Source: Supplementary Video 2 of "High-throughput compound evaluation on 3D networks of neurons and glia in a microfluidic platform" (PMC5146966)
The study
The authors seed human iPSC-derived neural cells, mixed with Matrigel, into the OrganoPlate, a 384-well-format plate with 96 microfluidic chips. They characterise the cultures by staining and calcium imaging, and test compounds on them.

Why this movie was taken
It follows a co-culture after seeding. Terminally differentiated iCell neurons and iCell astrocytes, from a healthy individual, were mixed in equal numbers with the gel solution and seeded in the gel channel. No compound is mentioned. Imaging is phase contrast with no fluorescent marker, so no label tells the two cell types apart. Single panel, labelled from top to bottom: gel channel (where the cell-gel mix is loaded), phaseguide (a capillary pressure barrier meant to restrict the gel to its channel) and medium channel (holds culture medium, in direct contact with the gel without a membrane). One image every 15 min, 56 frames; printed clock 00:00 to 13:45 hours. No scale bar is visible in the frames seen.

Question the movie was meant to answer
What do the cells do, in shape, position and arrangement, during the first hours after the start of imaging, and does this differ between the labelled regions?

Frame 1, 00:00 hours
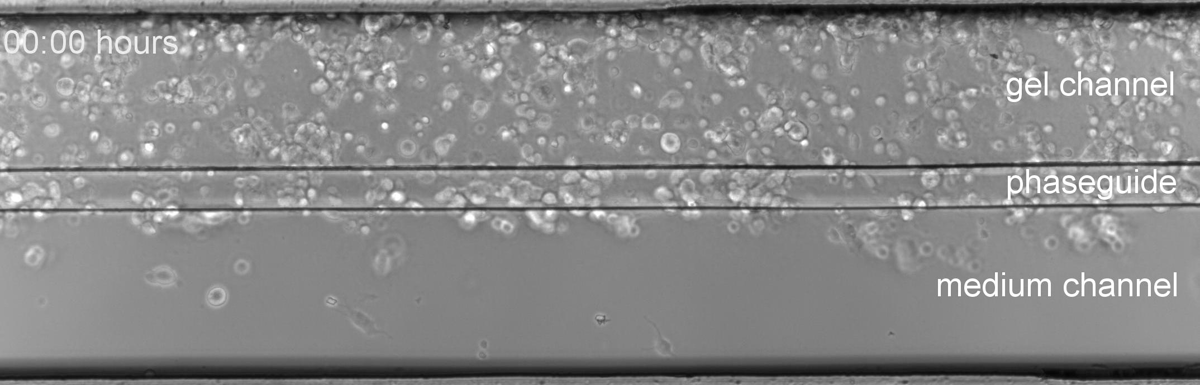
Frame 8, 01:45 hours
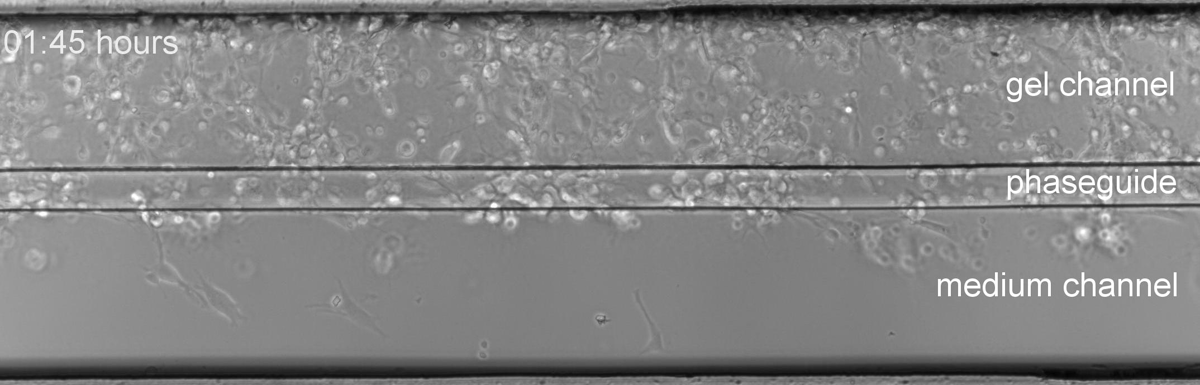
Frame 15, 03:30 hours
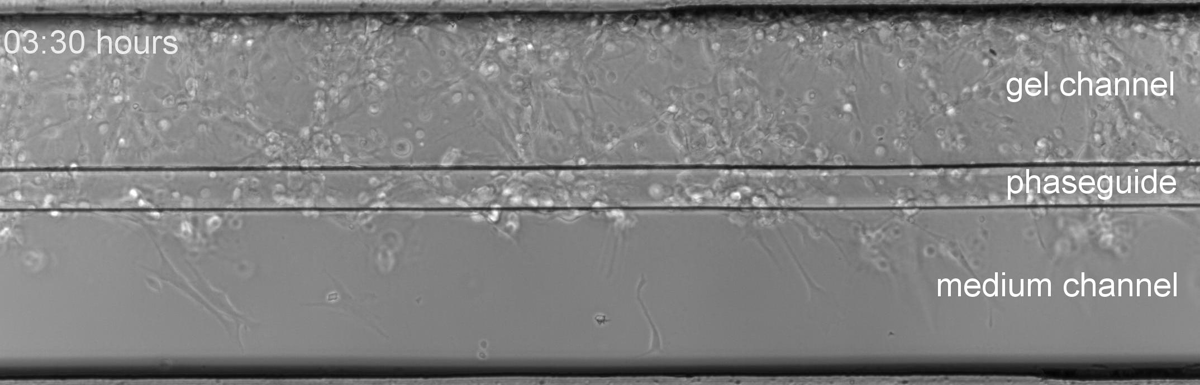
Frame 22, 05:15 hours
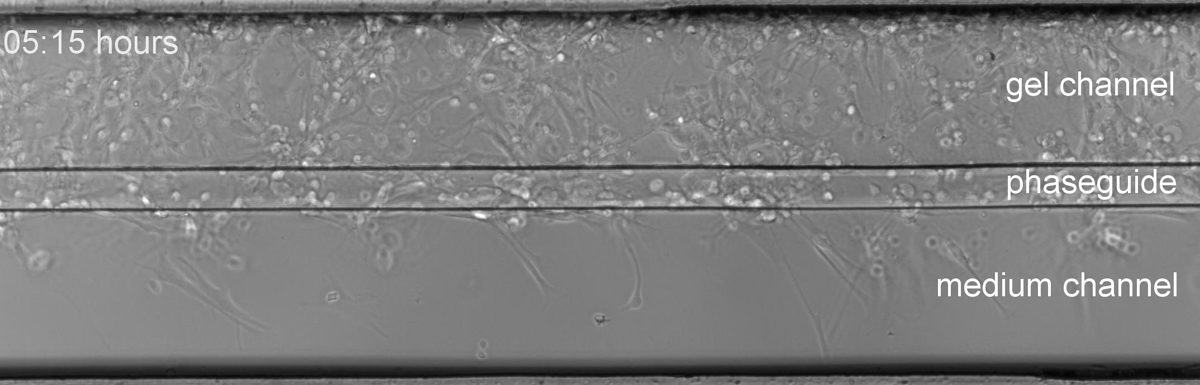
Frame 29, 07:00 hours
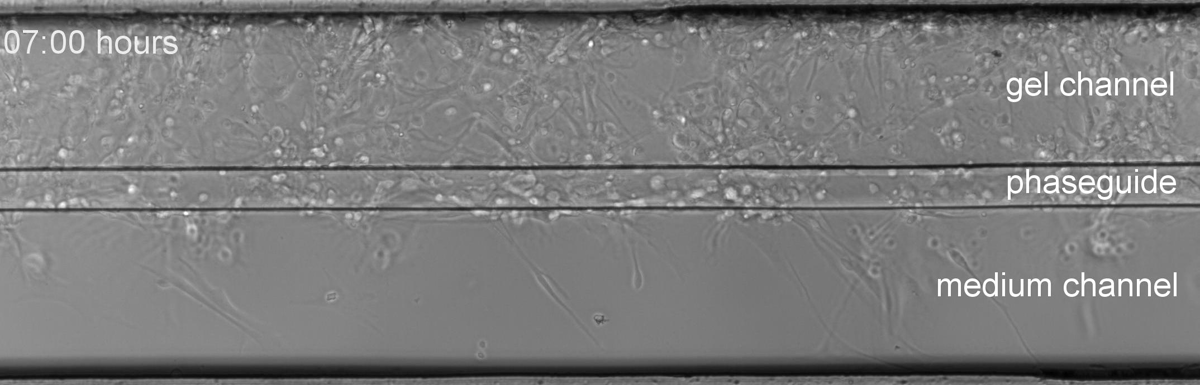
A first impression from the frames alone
A lone cell migrates toward the crowded phaseguide edge, against the prevailing outgrowth. Seen: the cell keeps one process pointing at the phaseguide from the first hour. Its body stays put until about 04:00, then follows, rounds at the rear, slows near the edge after 09:00 and merges with edge extensions. Edge cells nearby extend the opposite way. Inference: free-space seeking alone does not explain both directions. The process pointed at the edge before it reached it, so a diffusible cue, a matrix gradient shed from the gel, or chance initial polarity are all possible. One cell cannot separate these.

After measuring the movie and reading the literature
One stray cell crawls back toward the gel
Of four stray cells spread on the floor of the medium channel, one that began beside the far wall reached out a long arm, let go after four hours and crawled to the crowded gel edge, while the other three did not, so starting at a wall with open space on one side is explanation enough.

What steers this cell cannot be tested here: there is one such cell, no cell-free gel, no reversed chip and no label. The movement itself is real. Stage drift is at most 0.25 px across the channel, while the cell's rear moves about 95 px.

In the first frame the cell, beside the far wall, already has one process towards the phaseguide and another along the wall, so its polarity precedes imaging. The tip advances at about 12 px/h while the rear stays for 4 h. From frame 17 the rear lets go, jumps from y 341 to 310 between frames 19 and 22, and the tip speeds up to 19 px/h. The teardrop body follows at 14 px/h and nearly stops after 09:00, about 50 px from the line. It remains traceable to about frame 52, so 'merges' holds only for its process.

Edge cells do extend the other way, and one spindle body travels to the far wall. The first reader argued that free space cannot explain both directions. It can: edge cells have space towards the wall, a wall cell towards the edge. That is inference, and it does not explain why the cell crossed the channel rather than following the wall. The reader was right that one cell cannot separate a cue from chance.

The movie offers a small, hand-picked comparison. Of four isolated spread cells, one travels to the gel. A touches the edge with a process but its body stays; B elongates towards the far wall; D spreads three ways and stays. Against my reading, three of four put a process on the gel side, as a cue would also give. A and B overlap from about frame 9, so their later identities are uncertain. A weak bias is not excluded.

Pulling by edge processes is unlikely to start the movement, since the rear moved across a visible gap of about 20 px, and A was not pulled in after touching the edge. It may guide the last part. Flow is unlikely because debris is fixed.

The paper cites this video only for network formation; the passages read, all five figures and the legends show no such cell. Process first, body later is the known pattern of migrating neurons, and varied headings are known for astrocyte progenitors. Which applies is unknown, as the cell is unlabelled. The two other movies opened cannot test it.

Verdict: a well-seen case of ordinary migration; attraction is untested and not needed.

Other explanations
1. Diffusible cue or matrix gradient from the gel (about 18%). For: heading nearly perpendicular to the edge, 9 h persistence, faster tip nearer the gel (11.8 to 19.2 px/h), gel-side processes in 3 of 4 cells. Against: body migration in only 1 of 4; B elongates the other way; the tip's acceleration spans rear release, which alone could cause it. Untested by any perturbation.
2. Pulled in or guided by contact with edge processes (about 10% as the start; plausible for the last leg from f22). For: the rear jump (f20-22) coincides with the tip nearing edge processes. Against: the rear began to move at f17, with the tip (y 266) still about 20 px from visible edge processes (y about 245). A faint or out-of-focus contact is not excluded. A touched the edge without being pulled in.
3. Attraction to nearest neighbours (about 5%). A and B extend towards each other by f4-5; this does not predict the focal cell's long heading.
4. Flow or passive drift (<2%). Debris fixed; a round cell near x 241, y 266 barely moved for hours.
5. Stage drift or splice (<1%). 0.25 px drift in y and no jump in frame differences at f17-22. A small step at f16 is before the movement.

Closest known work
Nearest: PMC7490296 (opened), a review of saltatory neuronal migration: leading process extends, then the soma translocates with reduced rear adhesion. Same: long process first, anchored body, late rear release. Differs: migrating neurons, whereas this cell is unlabelled.
PMC11790904 (opened): process extension raises membrane tension and triggers somal translocation; cites that the soma moves once the process reaches a threshold length. Same sequence; differs in measured tension and cell type.
PMC9630450 (opened): astrocyte progenitors move erratically. Same: headings vary. Differs: mouse cortex.
PMC9028504 (opened): astrocyte branches grow where others are absent. Relevant to edge outgrowth; branch growth, not migration.
PMC6783273 (opened): network model and rat cultures in which neurons migrate towards inputs and cluster. Closest to the attraction reading; needs neurite overlap.
PMC7067464 (opened): iPSC neurons and astrocytes in a 2-lane OrganoPlate; the passages returned describe no stray-cell movement.
Left as new: only the setting, one stray cell on the medium-channel floor of this chip returning to the gel edge.

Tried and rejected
Drift and spliced frames: checked and rejected. Automated tip detection by temporal-median difference failed because the thin process fragments and edge cells dominate, so tips were read on rulers; rear detection worked to f40 and was then contaminated. Neighbour kymographs were unreadable because stationary cells vanish into the median; ruled montages were used instead. Round, unspread cells in the medium channel were not counted because they have no heading. A process along the far wall from the right (f33-56) was considered as another isolated cell, but it connects to the right-hand outgrowth and was not counted. Cell type could not be assigned. The two other movies opened cannot show migration.

